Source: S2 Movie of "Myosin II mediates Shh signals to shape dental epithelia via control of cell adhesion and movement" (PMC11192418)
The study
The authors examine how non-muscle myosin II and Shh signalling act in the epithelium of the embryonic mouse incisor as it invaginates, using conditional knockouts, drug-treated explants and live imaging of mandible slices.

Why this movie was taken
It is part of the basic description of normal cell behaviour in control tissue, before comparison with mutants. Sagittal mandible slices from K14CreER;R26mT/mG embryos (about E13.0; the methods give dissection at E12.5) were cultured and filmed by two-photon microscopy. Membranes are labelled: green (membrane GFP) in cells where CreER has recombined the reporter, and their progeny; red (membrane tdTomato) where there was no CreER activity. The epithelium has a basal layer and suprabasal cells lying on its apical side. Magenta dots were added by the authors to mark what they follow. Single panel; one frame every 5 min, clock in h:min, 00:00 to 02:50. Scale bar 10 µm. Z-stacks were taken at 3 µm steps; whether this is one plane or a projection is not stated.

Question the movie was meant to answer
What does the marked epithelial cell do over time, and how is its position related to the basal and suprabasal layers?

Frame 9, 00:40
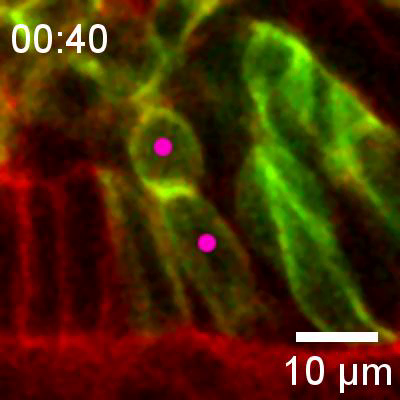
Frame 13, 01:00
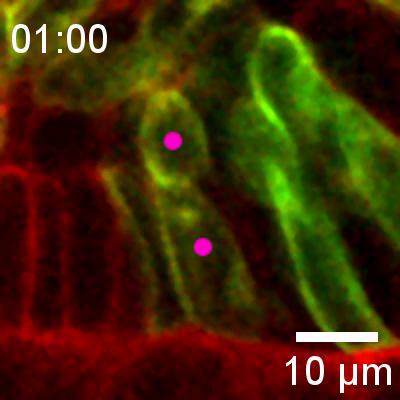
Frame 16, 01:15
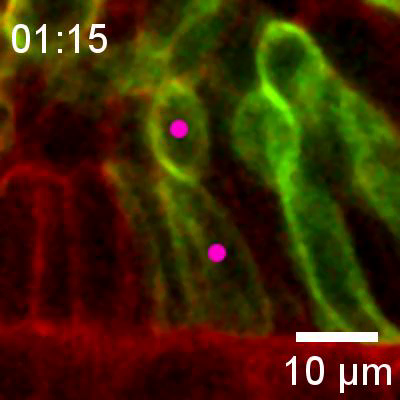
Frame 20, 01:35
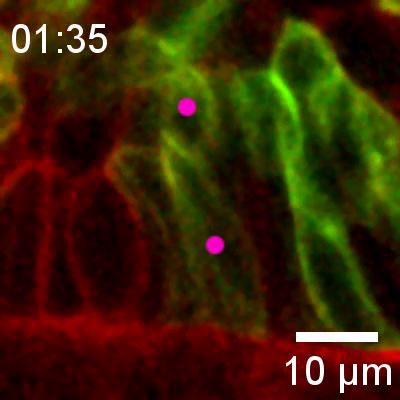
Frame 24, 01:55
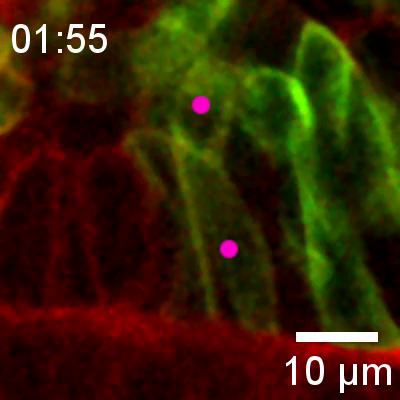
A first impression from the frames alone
A neighbour may be leaving the basal layer without dividing. Seen: a bulge appears beside the bright cell at about 00:40 and becomes a rounded body near 10 µm wide by 00:55. By my estimate its centre moves roughly 6 µm apically by 01:35, then stops, although the mesenchymal border on that side hardly rises. It never splits in view. From about 02:10 its base tapers, and by 02:45-02:50 it is a compact oval whose basal contour looks closed on top of a GFP-labelled strand. Inference: this fits division-independent delamination, running beside a perpendicular division in the same field, so the epithelium might feed the suprabasal layer in two ways at once. Alternatives are apical nuclear movement, a stalled mitosis, or a division or basal process outside the plane.

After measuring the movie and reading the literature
Apical rounded cell, delamination not shown
In a slice of growing mouse tooth, one rounded cell appears high in the lining beside a dividing cell and ends as an oval perched on a labelled strand, but its origin and its detachment cannot be seen, and direct exit of basal cells from this layer is already reported in the same paper and in earlier work.

The tests that would prove delamination are missing: this one cell is never seen as a full-height basal column, it is not seen to let go, and neighbouring z planes and a nuclear label are not available. What follows is limited to one cell in one movie.

The early mouse incisor epithelium has columnar basal cells standing on the mesenchymal border and suprabasal cells above them. The movie follows a perpendicular division. The first reader proposed that an unmarked green neighbour leaves the basal layer without dividing.

The shape changes are real. A faint bulge beside the bright column at 00:35-00:40 is a 9 x 10 µm body by 00:55. Its centre rises from 20.3 to 25.6 µm above the border between 00:55 and 01:35, then holds at 25-27 µm, while the border on that side does not move. It does not divide in view. From about 02:05 its base tapers, and it ends as an oval of about 7 x 10 µm.

Several measurements go against a simple exit. When it can first be outlined, the body is already 16-20 µm above the border. In the last frames brightness rises from body to strand without a gap, and the strand reaches the border in frames 29-34; whose strand it is remains open. GFP in the basal half of the adjacent column goes from 22 to 58 between frames 4 and 9 while the field average barely changes, which suggests that a cell moved into the plane just when the bulge appeared.

A division mostly out of plane is also a serious rival: at frame 12 the body sits on a bright patch above a separate column, like the marked sisters. Against it, the patch was there before and shifted basally, and body and column differ in colour at frames 9-10. Colour failed as a sister test on the known pair, and my width measure failed on the known division.

In S4, one marked cell keeps a rounded apical body on a thin process for more than six hours before losing it; that is 1 of 5 movies opened. By that single standard, the S2 cell is at most at an early stage. A cell body held apically on a basal process is my preferred account, at about 40%.

The biology is not new. The paper states that basal cells delaminate directly, beside vertical divisions. Molar slices showed a delaminating cell retracting its basal contact, and epidermal time-lapse showed both routes. What is left is one uncommented, undecidable example.

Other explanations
1. Apical daughter of a perpendicular division mostly out of plane, about 25%. For: at frame 12 the round body sits on a bright patch above a separate column, like the marked pair at frames 8-12, at a similar size. GFP/red of body 1.9-2.0 and column 1.9-2.1 at frames 12-14. Against: at frames 9-10 they differ (body 1.8-2.0, column 1.5). The bright patch is not new: a maximum of similar strength (222-243) shifts basally from y=129 at frame 5 to y=203 at frame 12. No metaphase rounding of the column was seen by eye. The ratio cannot identify sisters: the upper green cell also has about 2.0, and the marked sisters differ (1.06-1.33 and 0.83-0.93). 
2. A neighbouring or already suprabasal green cell moving or tilting into the plane, about 25%. For: the GFP entry in the basal half of the column; z steps of 3 µm and cells described as displaced in z. Against: a steady rise over 40 min. 
3. Apical nuclear movement in an attached basal cell that will not exit, about 5% as a separate case; overlaps the preferred account; membrane label does not show nuclei. 
4. Stalled mitosis, below 1%: no metaphase-like shape, and it ends as a tapered oval. 
About 4% is left for something else.

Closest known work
Nearest: PMC11192418 (source, opened): same tissue, stage and reporter; direct delamination in S4 with basal retraction. Left as new: only that one unmarked S2 cell may be another, not followed to detachment. PMC4784948 (opened in passages): live molar slices; a central delaminating cell retracting its basal contact, and shoulder cells extending apically while basally anchored; same process, different tooth. PMC8163813 (opened in passages): embryonic epidermis time-lapse, 46 delaminating cells, and 94 apical daughters of perpendicular divisions of which 44 reinsert and 50 stay up; same two routes, different tissue. PMC4760321 (opened in passages): molar placode stratification needs division, and simple delamination alone is judged insufficient; this goes against a large role for delamination without division, but does not exclude it beside division.

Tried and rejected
Green/red ratio as a lineage test: rejected; it fails on the known sisters and matches an unrelated-looking upper cell. Automatic width along the column: noisy, and did not cleanly recover the marked cell's rounding, so its failure to show rounding in the neighbour counts for nothing. New bright cleavage plate: not found; the bright patch was there before. Drift as cause of the rise: rejected. Automatic border at x=150 and box at the bulge site: unreliable, not used.

